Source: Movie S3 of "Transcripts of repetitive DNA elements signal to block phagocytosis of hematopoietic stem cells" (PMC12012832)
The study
The authors film macrophages and hematopoietic stem and progenitor cells (HSPCs) in living zebrafish embryos. Earlier work reported that a macrophage touching an HSPC may engulf it completely or take only a small portion and leave it alive. Here they test which signals in HSPCs influence these contacts, including the double-stranded RNA sensor Tlr3.

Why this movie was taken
It is the standard-morpholino control for companion movies of embryos with Tlr3 knocked down or inhibited. The caption names the region as the CHT (caudal hematopoietic tissue). Blue: Mpeg (macrophages); red: Runx1 (HSPCs; runx1+23:mCherry reporter). The blue reporter is probably mpeg1:BFP, but the caption does not say. Embryos in this experiment were 3 days post-fertilization. Single panel; scale bar 100 µm. The printed clock runs from 0:00:00.000 to 0:04:16.100, apparently h:min:s; the frame interval is not stated. The file has 11 frames, about 7 distinct.

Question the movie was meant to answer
In a control embryo, where are macrophages and HSPCs, do they come into contact, and what happens to each cell over time?

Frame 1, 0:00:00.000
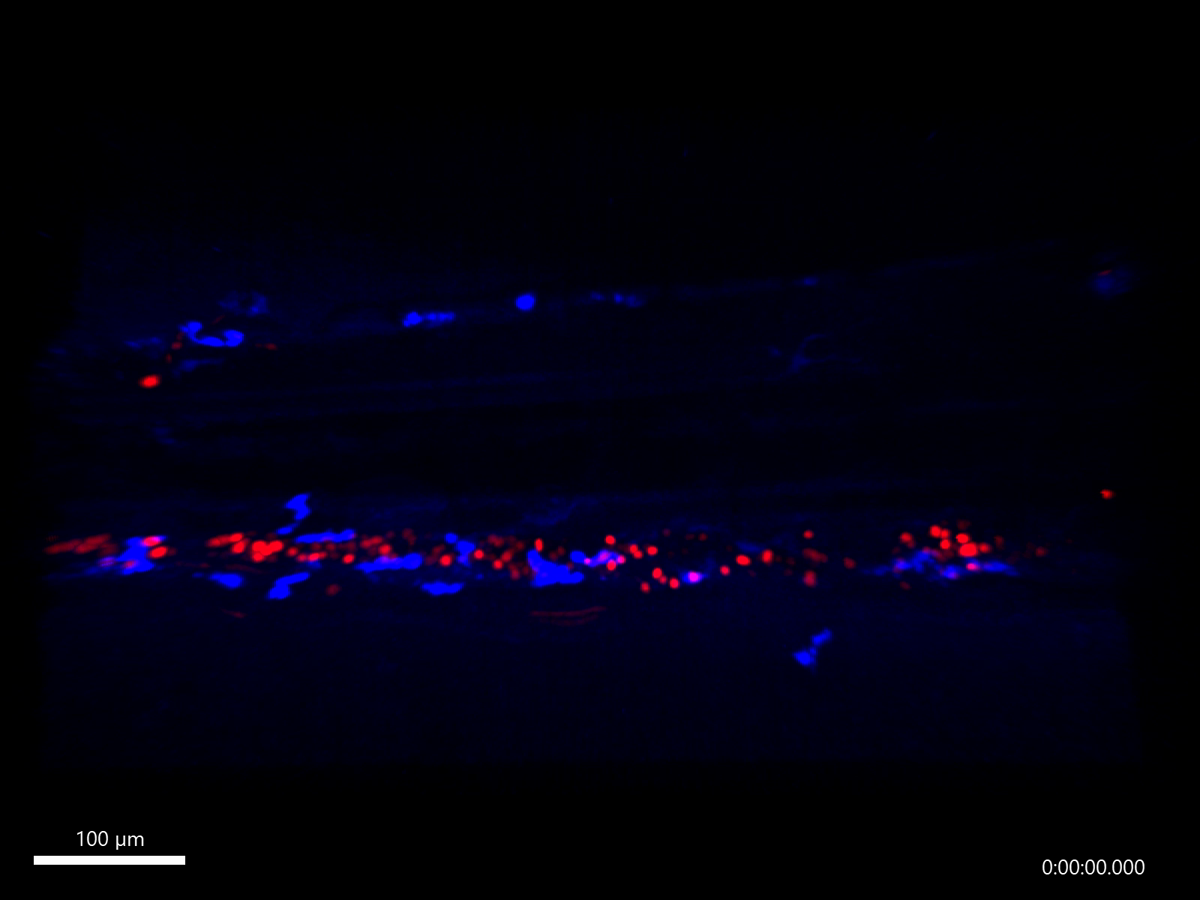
The caudal hematopoietic tissue is a temporary blood-forming niche in the tail of the zebrafish embryo. From other work, HSPCs born in the dorsal aorta travel here in the blood, lodge among the endothelial and stromal cells of the venous plexus, and divide. Resident macrophages crawl among them and probe their surfaces; a contact may end in release, removal of a small portion, or complete engulfment. The study asks which HSPC signals tip that outcome, including Tlr3, which senses double-stranded RNA inside cells. This control morpholino embryo should have intact Tlr3 and gives the baseline.

At the start, the niche is well populated. Dozens of Runx1-positive cells, mostly round and about 7–8 µm across, crowd a narrow band along the ventral tail, singly and in clusters. Mpeg-positive macrophages, larger and irregular or elongated, lie within and along the same band; others sit in dorsal tissue and below the niche, where HSPCs are few, consistent with general tissue surveillance.

Several macrophages abut HSPCs, and in a few places the two reporters overlap. This could mean close contact, HSPC material already inside a macrophage, or cells stacked in depth. One time point cannot separate these, so no uptake is established yet.

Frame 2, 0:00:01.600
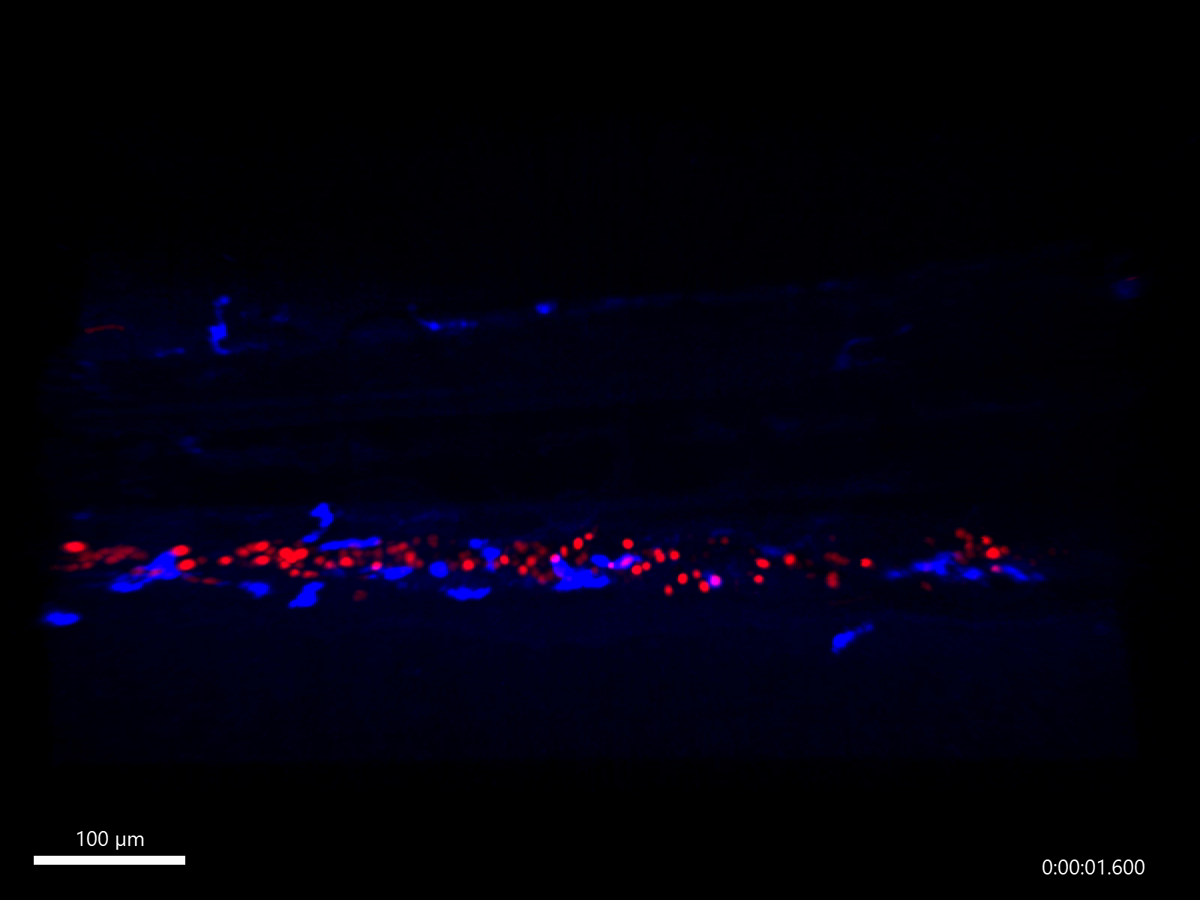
Macrophages are remodelling while most HSPCs stay lodged, as expected if niche adhesion holds the progenitors and actin-driven protrusion moves the macrophages around them. The whole tail shifts about 15 µm, but the HSPC clusters largely keep their arrangement. Against that pattern, a dorsal macrophage turns from a curved shape to an upright one, and a long Mpeg-positive body in the niche becomes an elongated and a rounded one, probably two touching cells separating. Such remodelling is implausibly large for 1.6 s, so the printed clock may not give true elapsed time.

One contact loosens without ending: a macrophage that overlapped the upper of two HSPCs no longer lies over it and now stretches ventrally, but its tip still abuts both cells, which remain round and bright. Elsewhere two overlaps persist, and an HSPC above a large macrophage now overlaps its edge; this could be closer contact or stacking in depth. No engulfment is shown. A lone dorsal Runx1-positive cell is gone, perhaps carried off by blood flow or no longer within the imaged depth.

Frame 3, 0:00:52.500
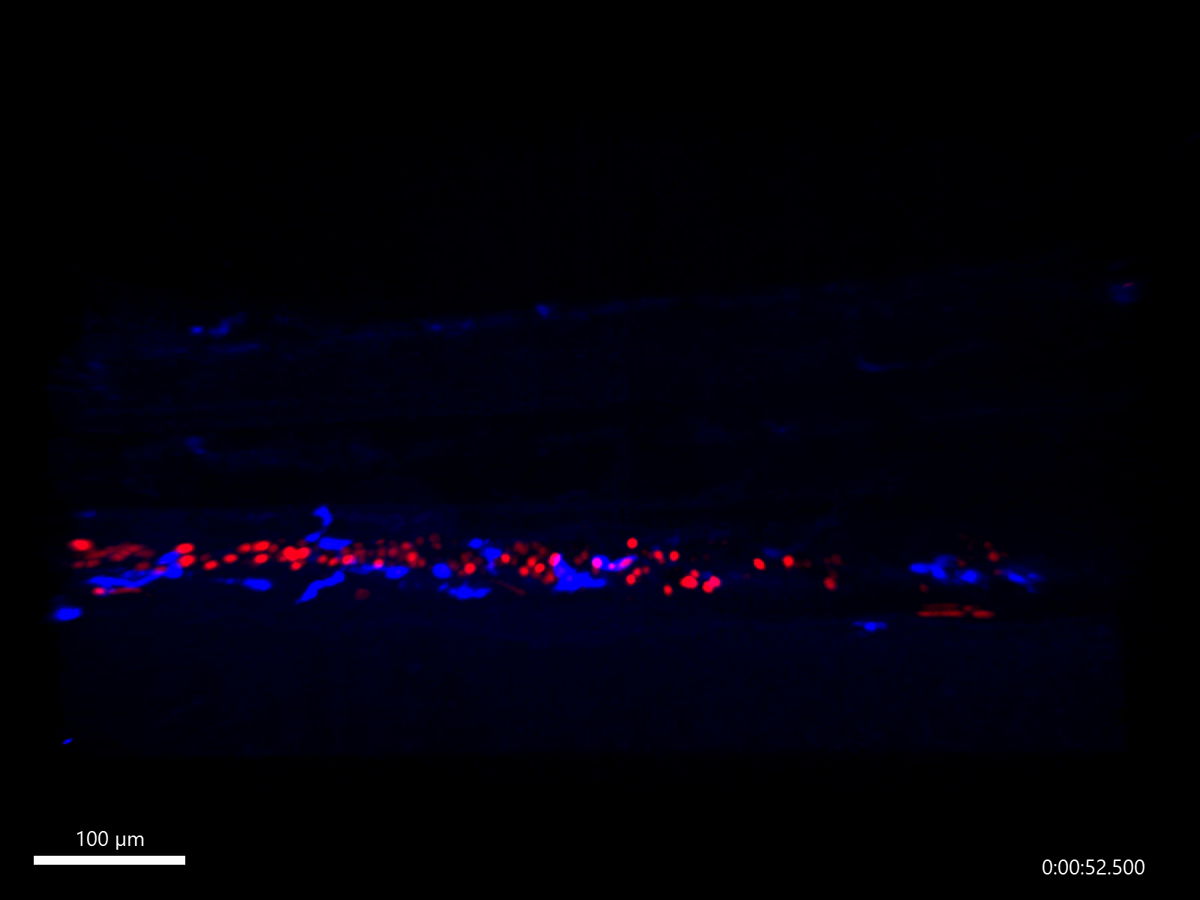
Macrophages keep patrolling the niche while most HSPCs stay anchored. Near one end of the band, a macrophage stretches a long arm along the ventral side of the HSPCs; the two bright HSPCs beside it remain round and intact, so this contact has lasted without visible uptake. Nearby, a ventral macrophage elongates toward the progenitors as a longer one on the dorsal side shortens, consistent with actin-driven extension and retraction.

Other contacts differ. In the sparser part of the niche, an overlapping Mpeg signal fades where Runx1-positive cells remain, suggesting release, though their identities are uncertain. Mid-niche, a bright Runx1 spot about the size of an HSPC now lies over the rounded end of a macrophage that carried none there before. This is the best candidate so far for a progenitor being wrapped, but a cell lodged above or below the macrophage would look the same. Older overlaps beside it persist.

Towards the other end of the band, several HSPCs dim without changing place and others are missing. Fading in place suggests that this part of the tail is leaving the imaged depth; some cells may also have detached or been removed, but no engulfment is seen. New Runx1-positive streaks along the ventral edge are probably cells flowing through venous channels, blurred during exposure.

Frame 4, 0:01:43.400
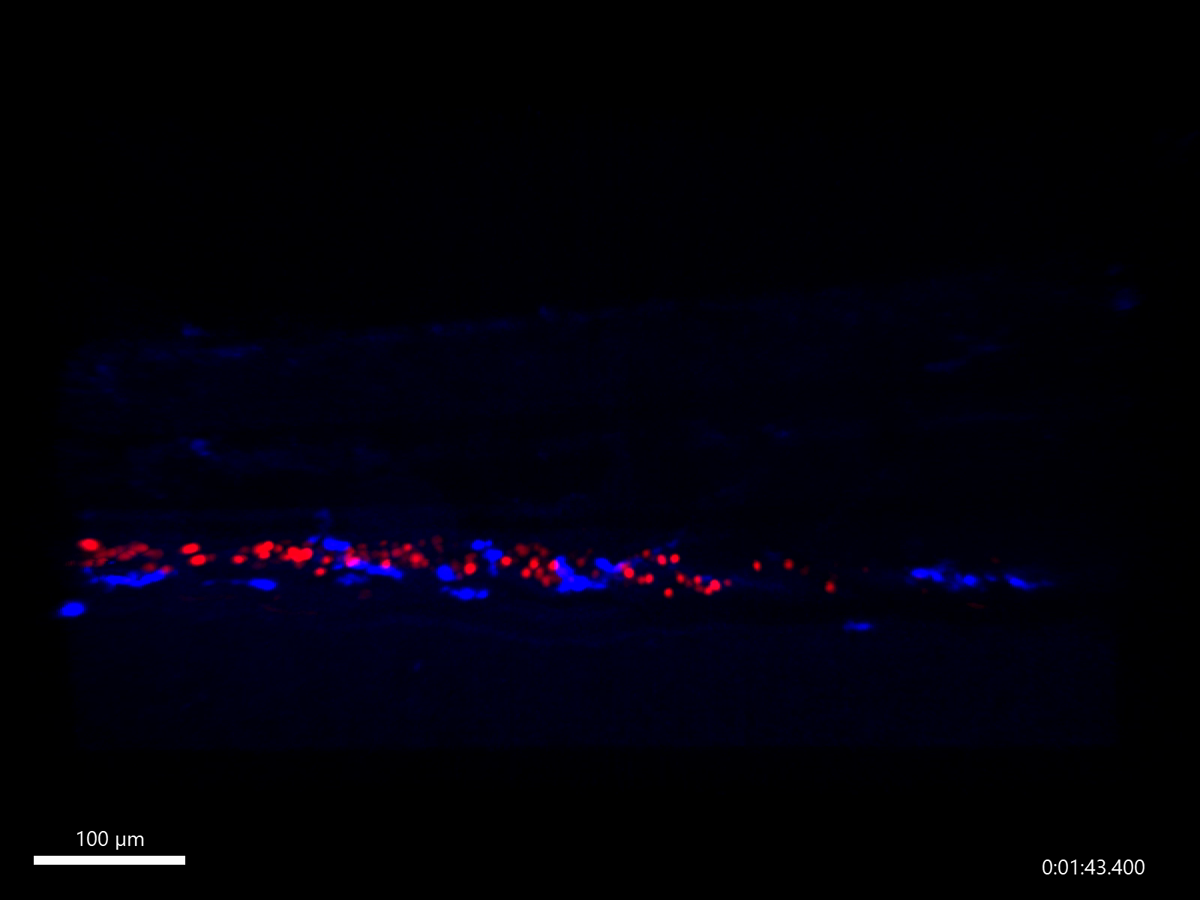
Macrophages are releasing some HSPCs while engaging others, so contact in this control niche is dynamic and does not by itself commit a progenitor to engulfment. The macrophage that had reached up to the bright HSPC pair has withdrawn that arm and lies along the ventral edge, leaving a gap of about 10 µm; both HSPCs remain round and bright, a probable release without visible loss.

Farther along, the slanted ventral macrophage has left its position, and Mpeg signal now spreads beneath the neighbouring cluster, probably that cell crawling in or a neighbour extending. One HSPC there overlaps Mpeg more strongly, consistent with tighter contact or early wrapping, though stacking in depth remains possible.

Mid-niche, the Runx1 spot that had just appeared over a macrophage's rounded end is gone, while that macrophage and the HSPCs around it stay bright. Its brief stay fits an HSPC or passing cell lying over the macrophage and moving away, although rapid uptake and breakdown cannot be excluded. An HSPC now sits beyond the macrophage's tip, so displacement is plausible there too.

The ventral Runx1-positive streaks have largely gone, supporting transient passage in blood rather than lodged HSPCs.

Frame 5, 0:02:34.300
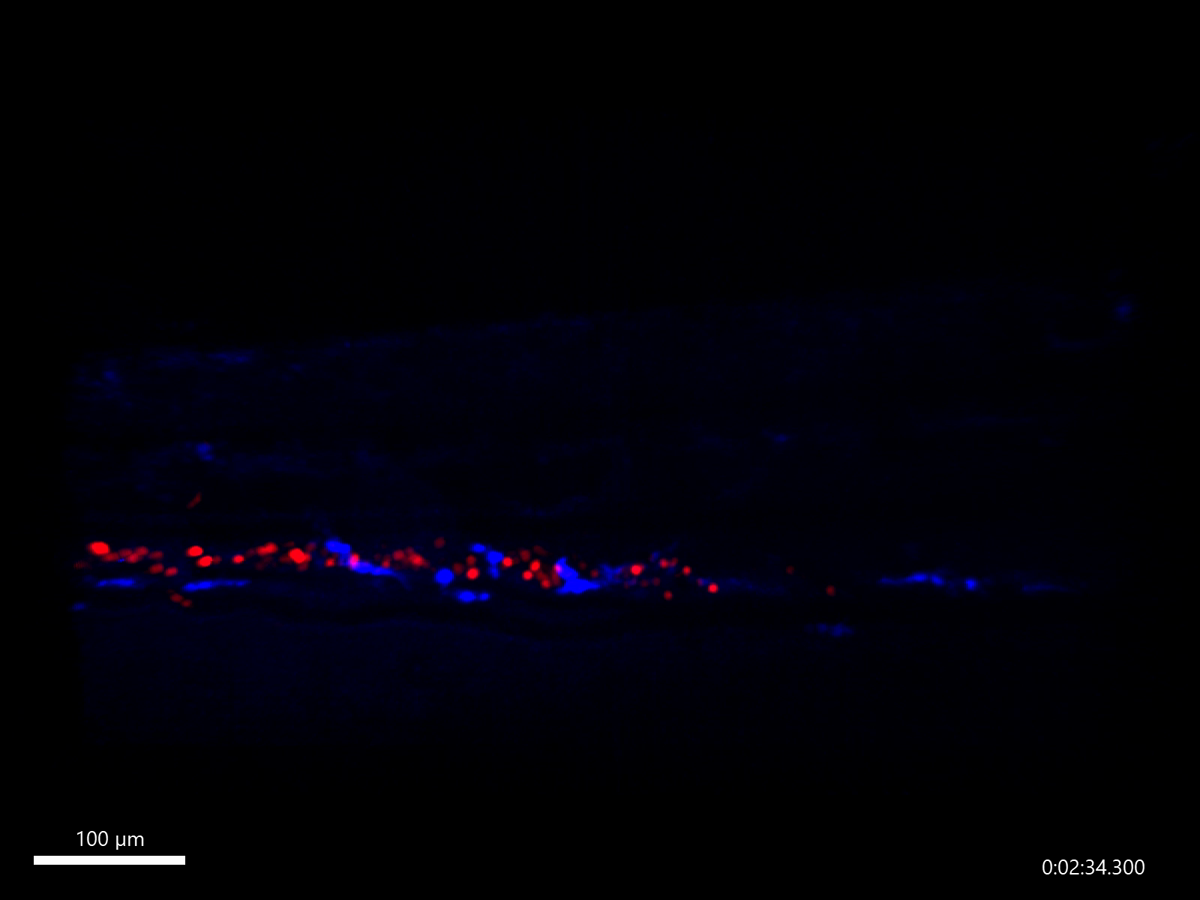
Macrophages keep moving along the ventral edge of the niche, and none is seen to consume the HSPCs it passes. One macrophage had a thin process pointing along the band; its body now lies about 40 µm away in that direction, with a process behind it. This fits actin-driven extension followed by forward movement of the body, if it is the same cell. The neighbouring macrophage shortens away from two HSPCs at its tip, and both persist, another possible release, although its Mpeg signal has dimmed too. The nearby bright HSPC pair remains intact.

Mid-niche contacts diverge again. One HSPC still overlaps a macrophage strongly, which could be sustained contact, uptake or stacking, while a second overlap close by has gone and a dim Runx1-positive cell remains beside it, more consistent with separation than digestion.

In the sparser end, most remaining HSPCs fade or disappear, and nearby Mpeg signal and the weak background of the fin fold fade too. The tail is probably leaving the imaged depth there, since engulfment would not dim all three. A dorsal Runx1-positive streak and a dim pair below the niche are probably circulating cells.

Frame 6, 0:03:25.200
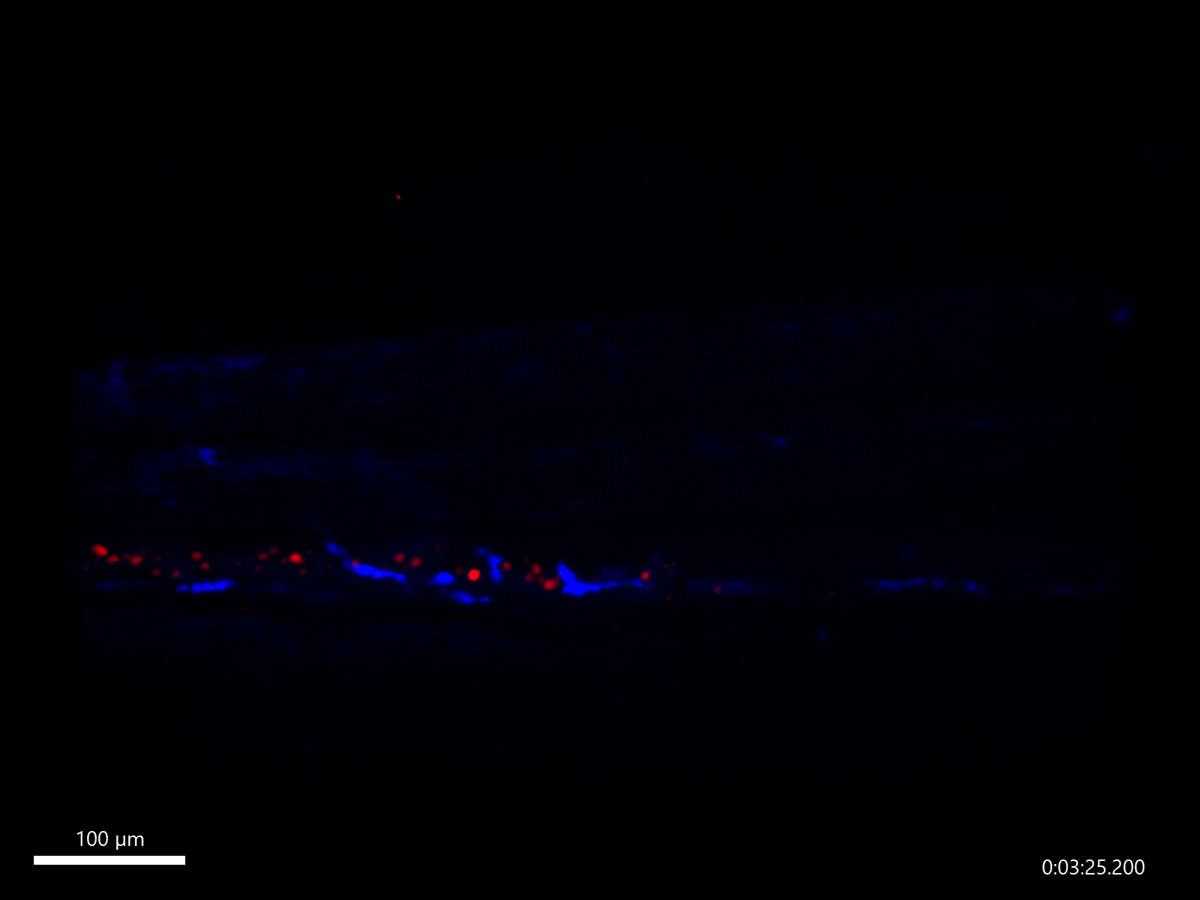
Macrophages continue to reach toward HSPCs without clearly engulfing any. Toward the sparser end, a macrophage extends a roughly 35 µm Mpeg-positive arm along the niche, probably by actin-driven protrusion, though a neighbouring cell may contribute. Its tip meets an HSPC that remains round, consistent with surface probing. Mid-niche, a rounded macrophage spreads beside a bright, intact HSPC.

Runx1 signal falls along the whole band, including in HSPCs away from macrophages, and many dim cells disappear. The fin fold's background fades with it, yet weak signal along the midline of the tail holds steady. The loss began at the sparser end and has now reached the other, so the tail is probably tilting out of the imaged depth; mass uptake would not do this, and uniform bleaching would not travel along the tail. The long-lasting mid-niche overlap is now only a faint Runx1 spot at the macrophage's edge; an HSPC a cell-width away stays bright, but many untouched cells also vanish, so digestion cannot be called. The long-tracked HSPC pair dims but both cells persist.

Beneath that pair, the ventral macrophage's bulk has shifted into the space of its thin process, so that process may have been leading rather than trailing.

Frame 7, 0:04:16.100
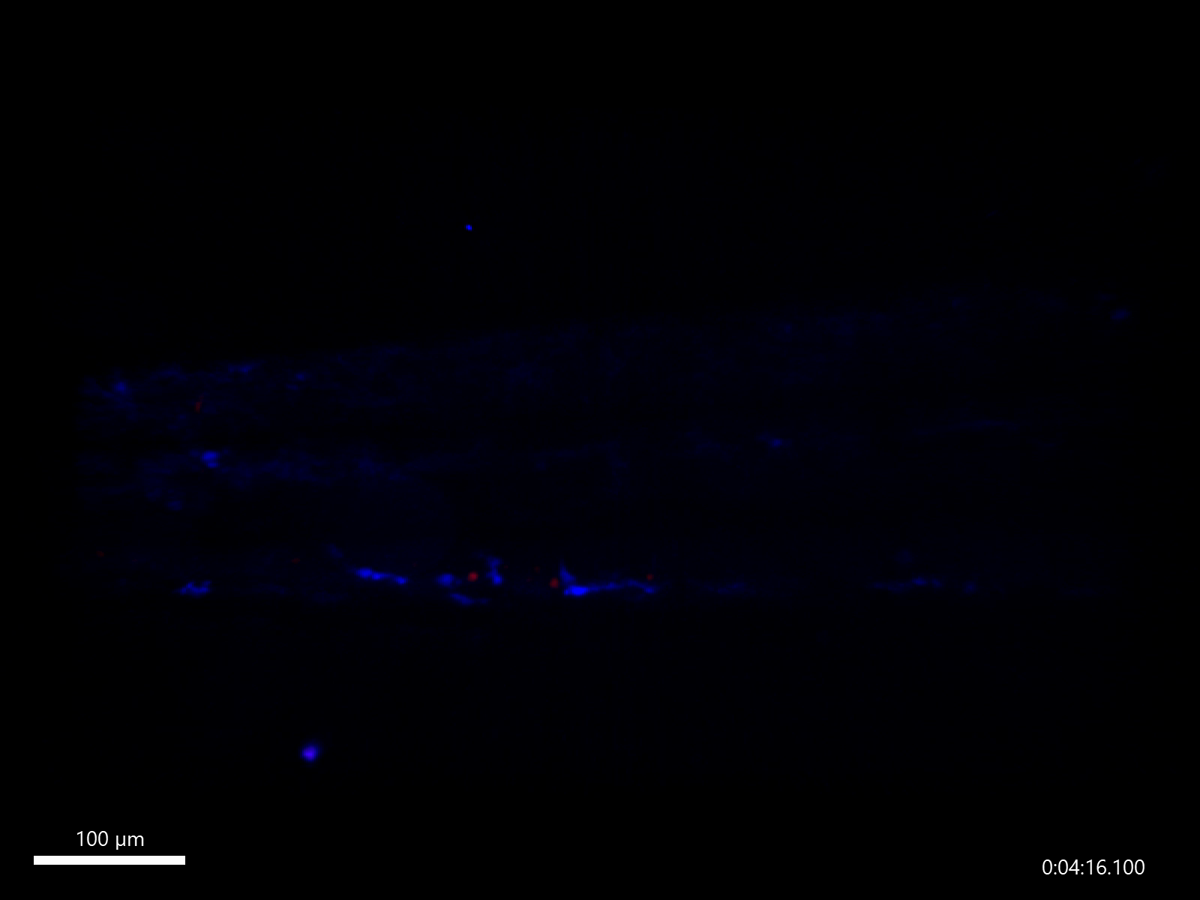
Macrophages largely hold their positions along the niche, and no engulfment is seen. The macrophage with the long arm keeps it extended, and the HSPC at its tip persists as a dim spot, so that probing contact has lasted without clear uptake. The rounded mid-niche macrophage also still lies beside an HSPC that is dim but round. The ventral macrophage under the long-tracked pair shortens from about 38 to 21 µm, probably retracting, though dimming may exaggerate this.

Nearly all Runx1 signal is lost along the band, near macrophages and away from them. The HSPCs still visible are mostly mid-niche, while equally bright ones nearer the densely populated end have almost gone. Mpeg dims too, but the weak midline signal does not. The niche is therefore probably leaving the imaged depth, rather than its HSPCs dying or being cleared. Both long-tracked HSPCs have disappeared, so the pair's fate is unknown.

A spot carrying both signals, newly visible well below the niche, is probably autofluorescent debris rather than a macrophage that ate an HSPC. Overall, this control shows repeated contact and probable release, with uptake unresolved.

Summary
The caudal hematopoietic tissue holds HSPCs against its vessels while mobile macrophages inspect them. At the start, dozens of round Runx1-positive HSPCs crowded the ventral band, with Mpeg-positive macrophages among and below them. From 0:01.6 to 2:34, macrophages changed shape and position around HSPCs that mostly kept their arrangement, as expected if niche adhesion anchors them. A macrophage touched a bright HSPC pair from 0:00 to 0:52; by 1:43 a gap of about 10 µm had opened, with both progenitors intact. At 3:25 another macrophage's long arm met an HSPC, still visible at 4:16. Runx1 streaks came and went, probably circulating cells.

Runx1 signal was lost in a sweep: from the sparser end between 0:00 and 1:43, then along the whole band by 4:16. Niche Mpeg and fin-fold background faded too, but weak midline signal stayed constant. The niche probably drifted out of the imaged depth; uniform bleaching or HSPC death would not give this pattern. The Tlr3-knockdown companion prints the same clock, yet keeps its Runx1 signal and changes as much in its first 1.6 s step as in later 51 s steps. The clock is therefore unlikely to be elapsed time. Movements of 35–40 µm per step also far exceed the 2–2.4 µm/min measured for macrophages on the larval zebrafish heart (PMC7604347).

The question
Partly. The movie clearly places HSPCs in the ventral niche, with macrophages among them, along its ventral edge and elsewhere in the tail (0:00 to 1:43). Apparent contacts are common; at least one probably ended in release (0:52 to 1:43), and one persisted at an arm's tip (3:25 to 4:16). No complete engulfment or removal of a small portion can be identified. Reporter overlap could be touching, ingestion or stacking in depth, and the late loss of the niche from view hides HSPC fates, including that of the long-tracked pair. Contact durations cannot be read from this clock. One control embryo says nothing by itself about what Tlr3 does.

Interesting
1. Macrophages often elongate along the niche, typically within about 15° of its long axis, and several line its ventral edge, including the long-armed cell at 3:25. Vessel walls may guide them and let one cell probe several HSPCs. Moderately sure of the alignment, unsure of the cause. Test: add an endothelial reporter and track macrophages in 3D.

2. A Runx1 spot about the size of an HSPC lies over a mid-niche macrophage only at 0:52 and is gone by 1:43, while that macrophage and nearby HSPCs stay bright. It could be a cell passing over, a brief hold and release, or fast uptake and breakdown. Low confidence in any one. Test: film full-depth stacks quickly with an acid-resistant HSPC reporter and a lysosome marker.

3. Runx1-positive streaks appear below the band at different sites (0:00, 0:52) and mostly vanish by the next views. HSPCs, or other reporter-positive blood cells, may keep circulating past the niche. Moderately sure of flow, unsure of cell identity. Test: film at high speed with a vessel label, then stop the heartbeat briefly.

